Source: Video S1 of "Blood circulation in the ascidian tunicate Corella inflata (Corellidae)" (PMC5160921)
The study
The author uses the relative transparency of the sea squirt Corella inflata, collected from a floating dock in San Francisco Bay, to study its heart, vessels and blood movement without surgery. Methods are neutral red staining and, in other experiments, injection of fluorescent dextran.

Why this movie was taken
It gives an overview of the right side of one living, intact animal, pinned in seawater. The animal was soaked in 0.1% neutral red for 10 min and washed. The red dye is a fairly non-specific stain; blood cells are recognised by their motion. Single colour view, no fluorescence. Per the paper, ventral is down and anterior is to the right; the dark mass at left is the viscera, and the heart tube is the vertical stripe just to its right, about one-third from the left edge. The branchial basket occupies a major part of the body. No clock or scale bar is printed; the methods give video frames as 1/30 s apart, but whether this file keeps that rate is unsure.

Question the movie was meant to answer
Where and how do blood cells move in the visible parts of the animal, and how does this relate to heart activity?

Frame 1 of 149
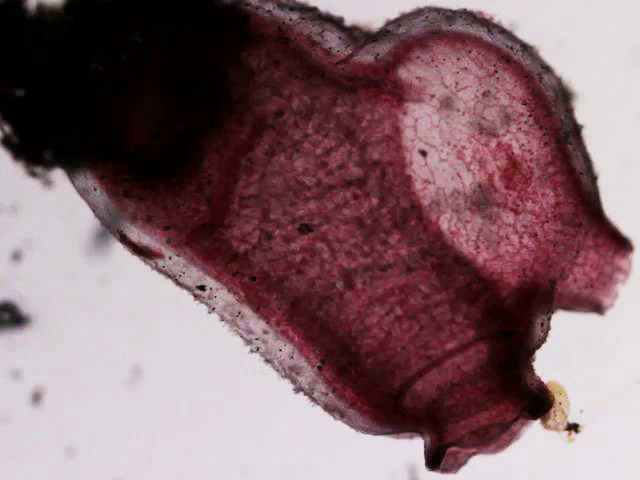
This is a living *Corella inflata*, a filter feeder built around its branchial basket, the broad, finely meshed wall filling mid-body. Opaque viscera lie posterior, and the heart is the dense oblique band between them and the basket. Of the two openings at the anterior end, the more ventral is probably the oral siphon. The other, beside the paler, net-patterned dorsal chamber, is probably the atrial siphon, which would make that chamber the atrial cavity. A translucent tunic encloses everything.

In ascidians generally, cilia drive water through the basket's perforations, while blood runs inside its bars through channels without an endothelial lining. The heart is a valveless myoepithelial tube that pumps by peristalsis: a constriction travels along it, pushing blood ahead, and its direction reverses periodically. One end typically supplies the ventral vessel beneath the endostyle and the basket, the other the viscera.

The movie asks whether blood cell movement in these channels follows the heartbeat. Neutral red has stained basket, heart region and body wall broadly, so only motion will distinguish blood cells from fixed tissue. The body looks intact and extended, with the basket spread open, but one frame cannot reveal whether the heart is contracting or which way blood is flowing.

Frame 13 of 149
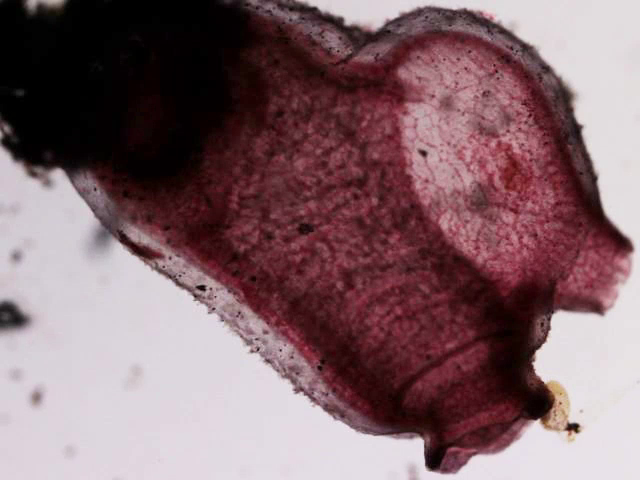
The heart is beating, and its squeeze runs from the dorsal, visceral end toward the ventral end. At the start the dorsal third of the tube is pale, as expected where the myoepithelial wall has closed and pushed the stained blood out. This pale stretch then moves to the middle of the tube, while the dorsal end behind it swells into a dark, rounded fullness against the viscera and the ventral end ahead of it stays dense. The siphons, body outline and pigment spot on the basket stay put, so this is local heart activity. Pale wall as contracted and dense wall as blood-filled is an interpretation, but the travel of the pale stretch is direct.

Blood is moving elsewhere too. The net in the wall of the dorsal chamber is a network of blood channels: stained clumps, probably blood cells, slide along its strands from the siphon end toward the dorsal and posterior side, faster as the squeeze nears mid-tube. Fainter movement in mid-body runs from ventral to dorsal, probably in the basket's bars, and the ventral margin just anterior to the heart darkens as if filling.

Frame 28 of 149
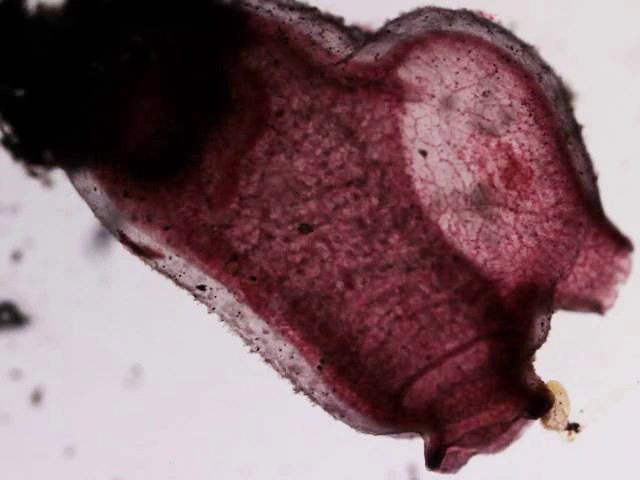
The heart completes a dorsal-to-ventral squeeze, and the tube refills behind it. The pale, emptied stretch travels from the middle to the ventral end, and the dense, blood-filled part lengthens after it as a smooth band with a blunt end. The basket beside it holds still, so this is a wave along the tube. The wall therefore relaxes and takes in blood from the visceral side as soon as the contraction has passed, while the blood ahead is pushed toward the ventral vessel that, in ascidians generally, supplies the basket.

The blood outside the heart responds to this stroke. Cells in the net of the dorsal chamber's wall travel fastest while the squeeze sweeps the ventral half of the tube, and begin to slow as it reaches the end. Mid-body movement from ventral to dorsal is brisk in the same frames. The ventral margin just anterior to the heart grows paler again, as if a pulse of blood has passed along it.

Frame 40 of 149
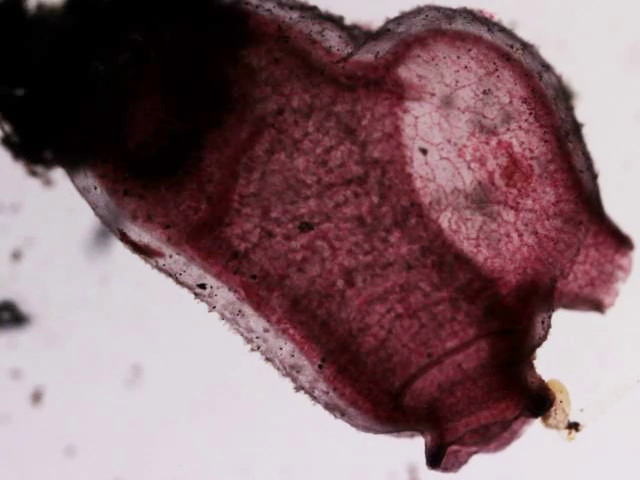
The heart finishes one squeeze and starts the next. The pale, contracted stretch leaves the ventral end, which fills again until the dense band meets the ventral body margin. Meanwhile the dorsal stretch beside the viscera slims and pales. This is a new contraction beginning at the visceral end, so the narrowing behind the band is the next wave arriving rather than the tail of the old one. The contraction is visible as this travelling pale stretch between filled parts of the tube.

Blood flow falls in the gap between strokes. Cells in the channels of the dorsal chamber's wall slow to roughly a third of their earlier peak speed, and the ventral-to-dorsal movement in mid-body weakens similarly, but neither stops nor reverses. This suggests that flow far from the heart depends on each stroke, with some elastic recoil or overlap of waves probably carrying it through the gap. The whole field, including debris off the animal, shakes very slightly in the last frames, so small texture changes there are not physiological.

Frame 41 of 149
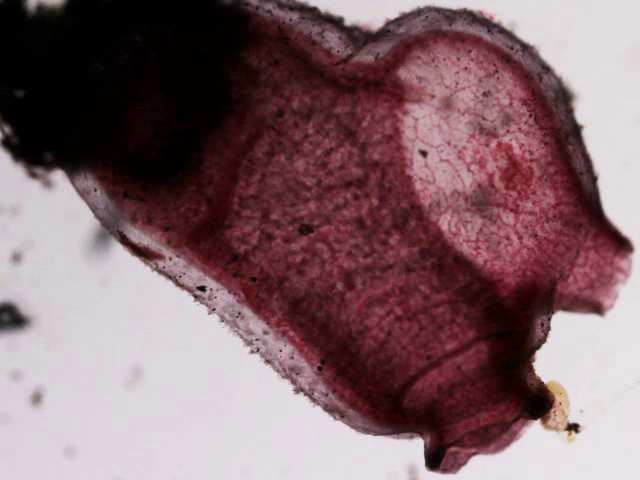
The heart shows no clear new step over this single frame. A fresh squeeze already occupies the dorsal part of the tube, where the wall is slim and pale, while the middle and ventral parts remain dense with blood down to the ventral body margin. The wave crosses the tube in roughly 33 frames, so one frame covers only about three percent of its run; the tube is early in a new stroke rather than paused at the end of the old one.

The basket mesh and siphon wall shift together with the debris outside the animal, so the whole field has been jolted slightly. That is not blood entering the branchial channels. Both siphons keep their shape, which argues against a body-wall contraction. Blood cells have just been moving slowly through the dorsal chamber's wall, and their step in a single frame is smaller than this jolt.

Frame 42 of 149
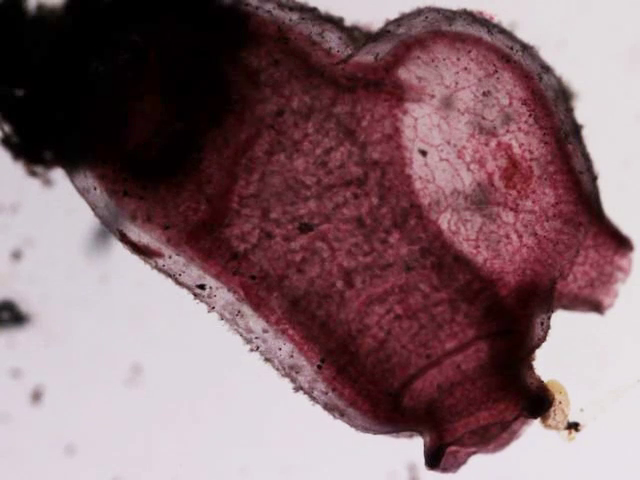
The heart is early in a new dorsal-to-ventral squeeze, with no clear new step in this single frame. The slim, pale dorsal stretch marks contracted wall; the dense band ahead of it still reaches the ventral body margin and is the blood waiting to be pushed out. The slight softening of the band's dorsal part is no larger than the change in nearby tissue, so it does not measure how far the wall has closed.

The ventral strip just anterior to the heart shows no distinct pulse in one frame. The elongated dark patch in the tunic near the heart's ventral end stays put and is fixed material. The siphons and body outline keep their form, apart from a tiny shake shared with debris off the animal, so the body wall is not adding its own squeeze. The continued dense ventral half shows that the main ejection of this stroke is still to come.

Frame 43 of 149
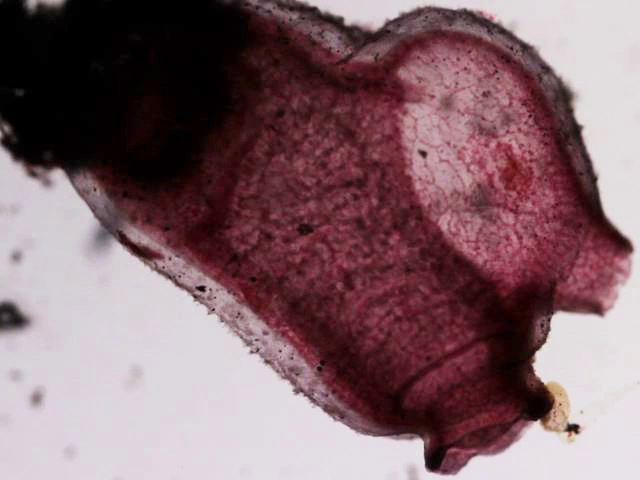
The heart is still in the early part of its squeeze, with no clear new step in this single frame. Its band reaches the ventral body margin. The dorsal stretch looks thinner and fainter, in line with contraction moving down from the visceral end, although basket texture changes as much within this one frame. The part of the tube closest to the viscera may already be relaxing and refilling behind the wave, but it is partly hidden by the opaque viscera.

The tissue around the oral siphon and the junction between the siphons keeps its form. The fold across the siphon base and the rim hold their shape, giving no sign that siphon muscles are squeezing blood through the body wall. The altered grain of the basket belongs to a slight shake of the whole field. Cells in the branchial and body-wall channels move too little in one frame to be separated from it.

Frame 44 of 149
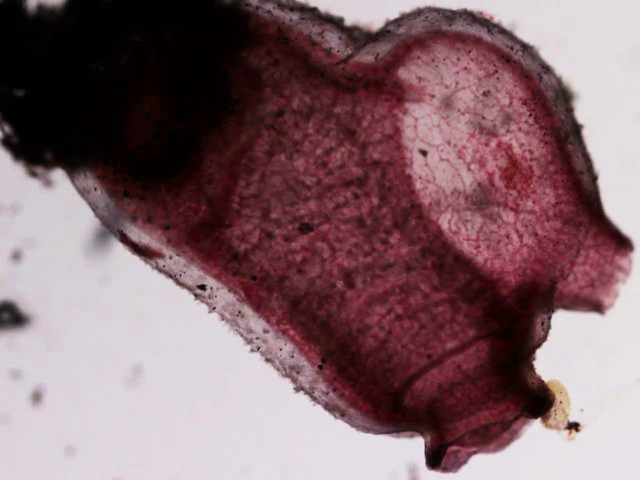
The heart's squeeze is moving through the dorsal part of the tube, with no clear new step over this single frame. Its dense band still runs along the posterior edge of the basket to the ventral body margin, ahead of the contraction. The slightly more mottled tissue posterior to the band's ventral part changes no more than the basket does, so it is not evidence of blood leaving there.

The anterior basket and oral siphon base keep their form: the curved fold, the dark tissue between the siphons and the small pigment spots hold their places apart from a tiny shake of the whole field. The body wall is therefore not visibly squeezing blood along. The shake and a slight loss of sharpness account for the basket's changing texture. They also hide the very small step that a blood cell makes in one frame, so this moment adds nothing about branchial flow.

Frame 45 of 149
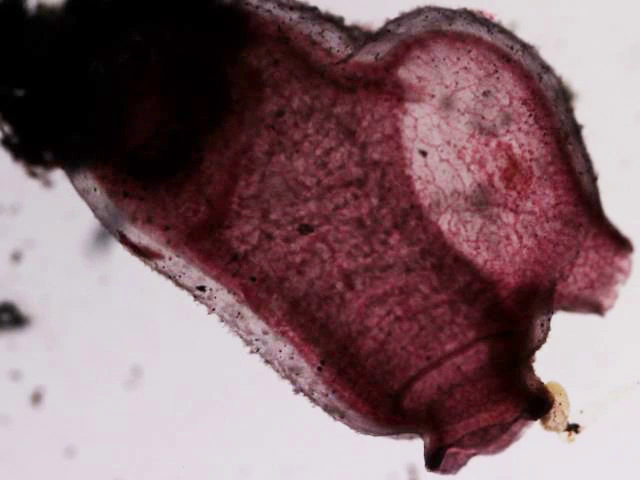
The heart is part-way through a squeeze that began at the visceral end, rather than at the end of its run. The band still meets the ventral body margin, and the diffuse dorsal stretch marks the region the contraction is crossing, though the basket blurs by a similar amount in this one frame. A contraction takes roughly 33 frames to cross the visible tube, so each frame covers only about three percent. The previous one left the ventral end about ten frames ago and the next had already begun by then, so the heart does not pause between waves.

The oral siphon base, its curved fold and the tissue between the siphons keep their form, so there is still no sign of body-wall squeezing. The blur comes with a slight shake of the whole field, and it masks the short steps of blood cells in the basket.

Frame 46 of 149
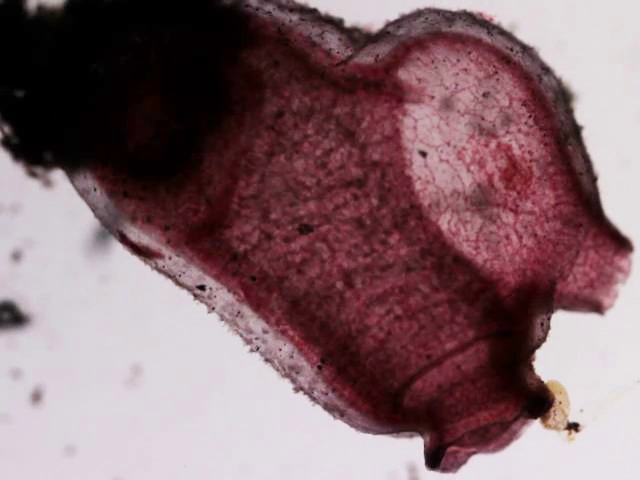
The heart is refilling at its visceral end while the squeeze moves on toward mid-tube. Tissue beside the viscera, where the next blood enters, is slightly denser. The basket and the tissue between the siphons darken too in this frame, so the step alone is weak evidence, but density returning there is expected once the contraction has passed. The dorsal and middle stretches remain slim, and the band still meets the ventral body margin.

The oral siphon's base, curved fold and rim hold their form, so the body wall is not visibly helping to move blood. The bars of the basket and the net in the dorsal chamber's wall change mainly in grain because the whole field is shaking slightly. Blood cells have been seen sliding through that net in earlier frames; one frame is simply too short to see their next step, so flow has not stopped.

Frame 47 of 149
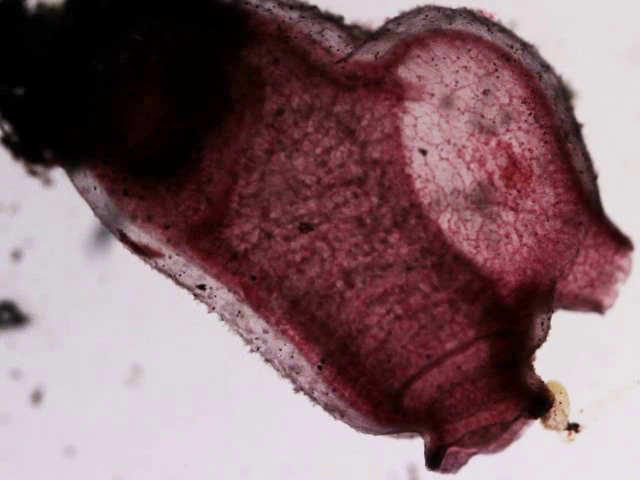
The heart is taking in blood at its visceral end behind the advancing squeeze. The denser tissue beside the viscera persists, and its rounded border toward the basket is slightly clearer. Detail sharpens across the whole animal as a slight shake of the field subsides, so the sharper border itself is not physiological, but the persistence of the density is. Farther down, the slim pale stretch marks where the wall is contracting, and the band ahead still reaches the ventral body margin.

The wall of the dorsal chamber also looks crisper, while its net keeps the same meshes and the pigment spots and reddish patch hold their places. The chamber is therefore not contracting. The strands of the net are blood channels, as the cells seen sliding along them earlier show; within this one frame no separate step can be measured.

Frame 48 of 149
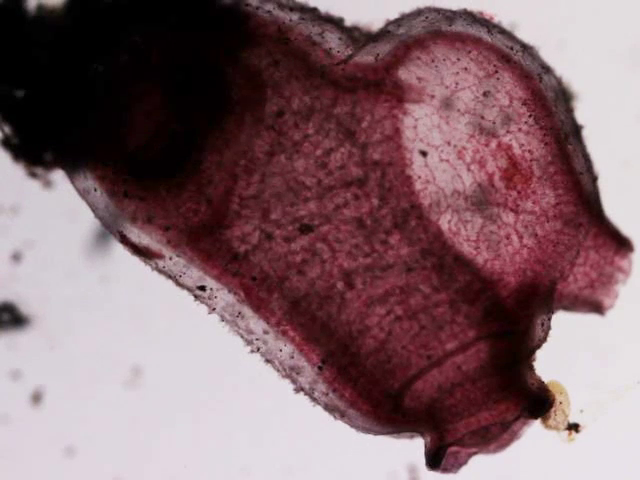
The heart is refilling at the dorsal end. The fullness against the viscera has lasted, and its rounded border bulges slightly farther toward the basket, while the contraction is now nearing the middle of the tube. The ventral part of the band still reaches the body margin, with no measurable emptying yet.

The heart is thus filled at both ends with a squeeze between them. The dorsal fullness is wall that has relaxed behind the contraction, and the ventral density is blood still to be pushed out. In a valveless tube this closed stretch would separate the incoming blood from the blood being ejected.

Around the heart's ventral end, the small ring-like structure, the tunic spots and the elongated dark patch keep their places, so the body wall is not pulling on this region. Over the past several frames cells in the dorsal chamber's wall have been gaining speed again, as the new stroke gets under way.

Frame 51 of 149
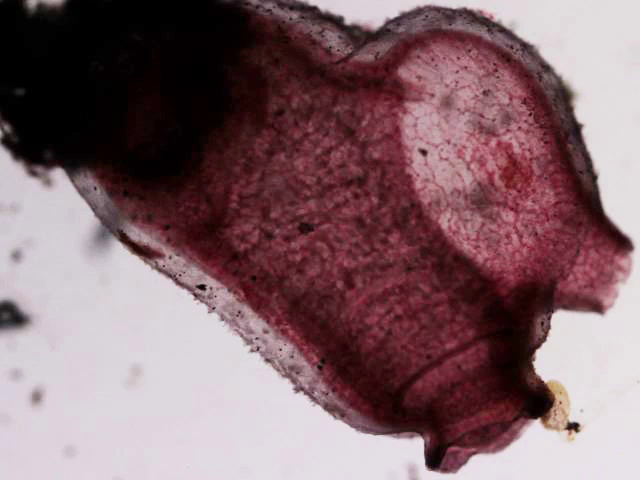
The heart's squeeze is crossing the middle of the tube. Through its middle course beside the basket the dense band fades over these three frames and merges with the surrounding tissue, while its ventral end by the body margin stays dark and the fullness against the viscera persists. A pale middle between a refilled inflow end and a still dense outflow end is a contraction in mid-tube, with blood entering behind it and being driven out ahead. It repeats the stage seen early in the movie, about 37 frames ago, and runs in the same direction.

The ring-like structure, tunic spots and elongated dark patch near the heart's ventral end stay put, so the change is not caused by the body wall shifting. Blood in the dorsal chamber's wall is again moving near its fastest, still toward the dorsal and posterior side. The ventral margin just anterior to the heart is dark again, as it was at the same stage of the last beat.

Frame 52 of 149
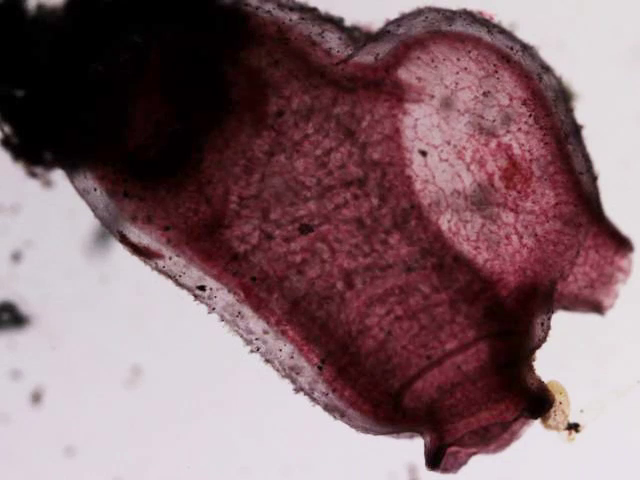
The heart takes no clear new step over this single frame, but it is in mid-squeeze rather than between beats. The dense tissue against the viscera is the refilled inflow end; its edge looks slightly firmer, probably image texture. The middle of the tube remains faint beside the basket, and the ventral end near the body margin stays dark. The faint stretch is itself the contracted part, lying between blood that has entered and blood still to be ejected.

The tunic beside the heart's ventral end, including its elongated dark patch, does not move. No separate mass can be followed along the ventral strip in one frame, although the strip is near its darkest of the beat, which fits blood being pushed into the ventral vessel now. The fullness should lengthen ventrally as the squeeze passes on.

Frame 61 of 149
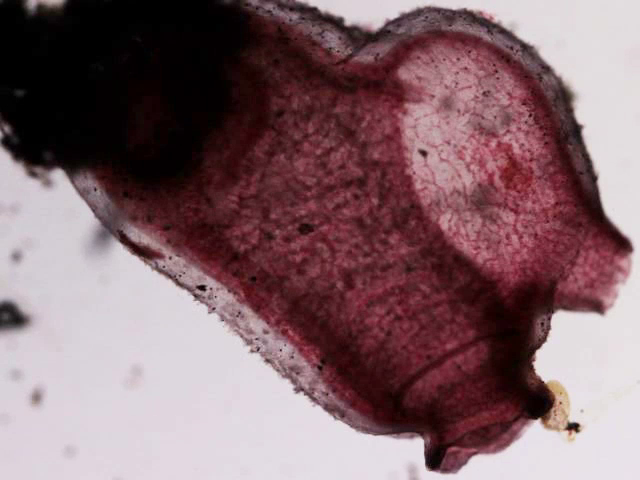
The heart drives its squeeze into the ventral half of the tube, again from the visceral end. The pale, contracted stretch moves on toward the ventral end, and the dense part behind it lengthens along the posterior edge of the basket as a smooth band with a blunt end partway down. The basket's pigment spot holds still, so this is a wave along the tube. The dark patch at the ventral end shrinks as its blood is pushed out.

The stroke drives blood elsewhere at near its highest speed. Cells in the channels of the dorsal chamber's wall stream toward the dorsal and posterior side, and mid-body movement runs from ventral to dorsal. The ventral margin just anterior to the heart pales from its earlier maximum, first close to the heart and then a little farther forward. That is consistent with a pulse of blood travelling anteriorly along the ventral vessel. The cycle repeats about every 37 frames, with no reversal between these two beats; pacing from the visceral end probably sets the direction.

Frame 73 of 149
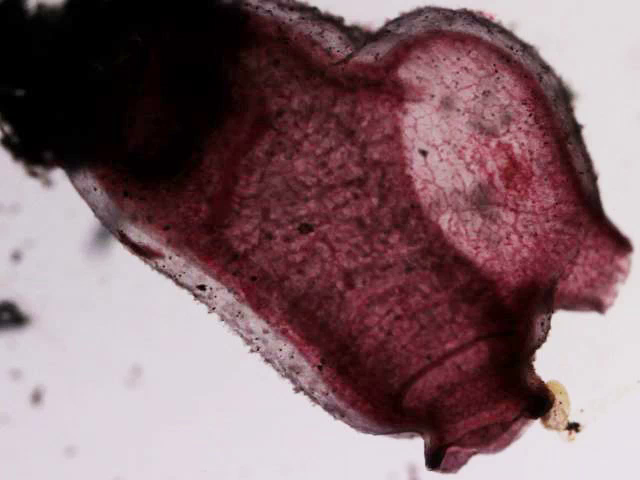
The heart ends its second observed squeeze and begins a third in the same direction. The pale, contracted stretch reaches and leaves the ventral end, so the dense band behind it extends to the ventral body margin. Before that happens the dorsal stretch slims and stands off from the viscera, because a new contraction has already started there. One wave therefore enters as the previous one leaves. In a valveless tube this overlap would help stop blood slipping back toward the viscera.

The interval matches the previous beat, about 37 frames; if frames are 1/30 s apart, that is about 1.2 s. The regularity suggests one pacemaking end, probably the visceral one.

As the wave runs out at the ventral end, blood cells in the dorsal chamber's wall fall from near their fastest to roughly half that speed, and mid-body movement from ventral to dorsal slows too. Both continue in the same direction, so distant flow follows the beat without stopping.

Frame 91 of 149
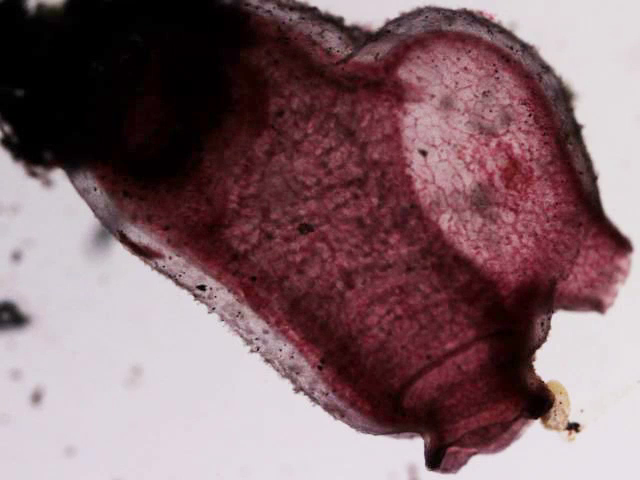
The heart sends its third squeeze from the visceral end to the middle of the tube. The band slims and fades dorsally while its ventral stretch stays dark, then fades through the middle. Behind the contraction a new fullness swells against the viscera and bulges toward the basket. So one end is refilled while blood ahead of the squeeze is still leaving the other. In ascidians generally, the heart tube lies inside a fluid-filled pericardium, so closing one part probably helps the relaxed part expand and draw in visceral blood.

The refill returns about 37 frames after the last, with no reversal. Blood flow follows: cells in the channels of the dorsal chamber's wall are slowest early on, as the previous wave leaves the ventral end, then speed up to more than twice that as the new squeeze approaches mid-tube. Mid-body movement from ventral to dorsal rises likewise, and the ventral margin just anterior to the heart darkens again. Branchial delivery thus appears tied to the beat.

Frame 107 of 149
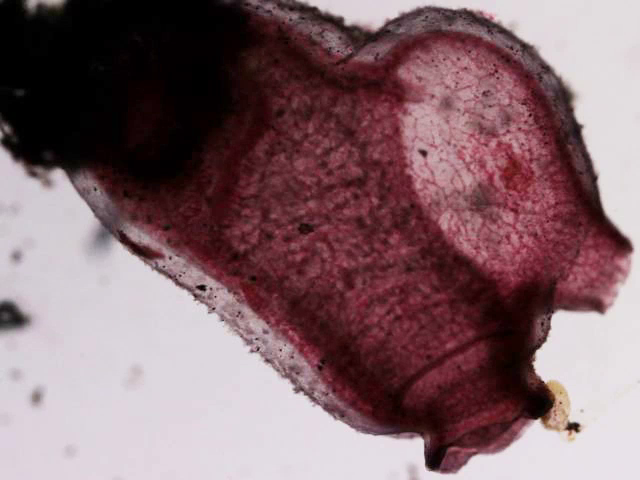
The heart drives its third squeeze through the ventral half of the tube, again from the visceral end. The pale, contracted stretch moves from the middle to the ventral end, and the dense, refilled band lengthens behind it with a blunt front. By the end the dorsal stretch slims and pulls clear of the viscera as a fourth contraction starts there. The same stage came about 37 frames ago, so pacing is steady without reversal.

Blood cells in the dorsal chamber's wall run fastest while the squeeze crosses the ventral half, then slow as it reaches the end; they never reverse. Their path, toward the dorsal and posterior side, would carry blood back toward the viscera, the heart's inflow side.

The stained patch on the ventral margin just anterior to the heart loses density as the wave runs out, while nearby tunic spots stay fixed. Having darkened as the squeeze neared mid-tube, it behaves like a vessel that swells during ejection and narrows afterward, which favours pulsed outflow over tugging.

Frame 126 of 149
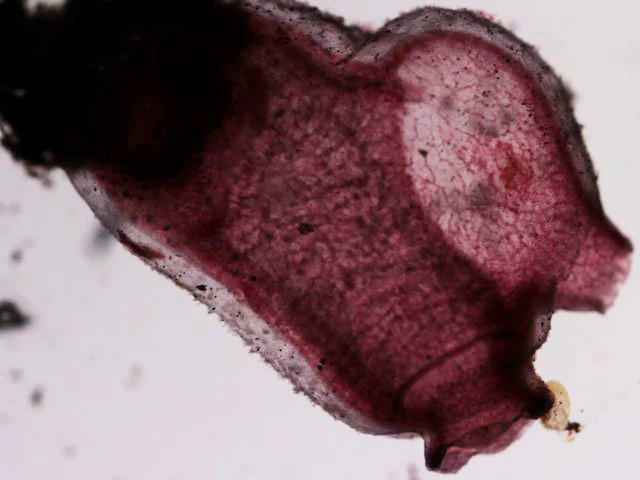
The heart completes its third squeeze and carries the fourth from the visceral end to mid-tube. The dense band reaches the ventral margin as the old contraction leaves, then slims and fades dorsally and later through the middle as the new one comes down. Density is left at the ventral end, still to be ejected, while a new fullness swells against the viscera behind the wave. Filling and emptying overlap again, about 37 frames after the last such stage and without reversal, which fits continued pacing from the visceral end.

Blood cells in the dorsal chamber's wall slow to a minimum as the third wave leaves the ventral end, then recover to well over twice that speed. Mid-body movement from ventral to dorsal dips and recovers with them.

The stained patch on the ventral margin just anterior to the heart regains density as the new squeeze nears mid-tube, while nearby tunic spots hold still. Its rhythm matches the beat, and movement along the margin runs anteriorly, so blood is probably pulsing into the ventral vessel.

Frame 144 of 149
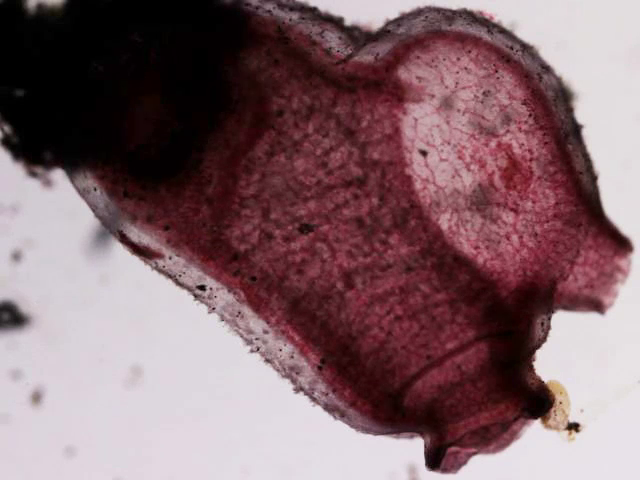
The heart drives its fourth squeeze from mid-tube to the ventral end, still without reversing. The pale, contracted stretch runs ventrally, the last blood ahead of it clears from the ventral end, and the dense, refilled band lengthens behind it with a blunt front. The pale tissue ahead of that front is the contraction itself. Late in the interval the dorsal stretch slims and separates from the viscera as a fifth contraction begins.

This stage comes about 37 frames after the last, so the rhythm is steady. In ascidians generally, the heart's direction can reverse, so its absence over a few beats says little.

Blood cells in the dorsal chamber's wall again peak in speed while the squeeze crosses the ventral half and slow as it reaches the end. The stained patch on the ventral margin loses density over the same frames, as it did in the previous beat, which supports pulsed outflow into the ventral vessel. The ventral-to-dorsal movement in mid-body continues, probably in the basket's bars.

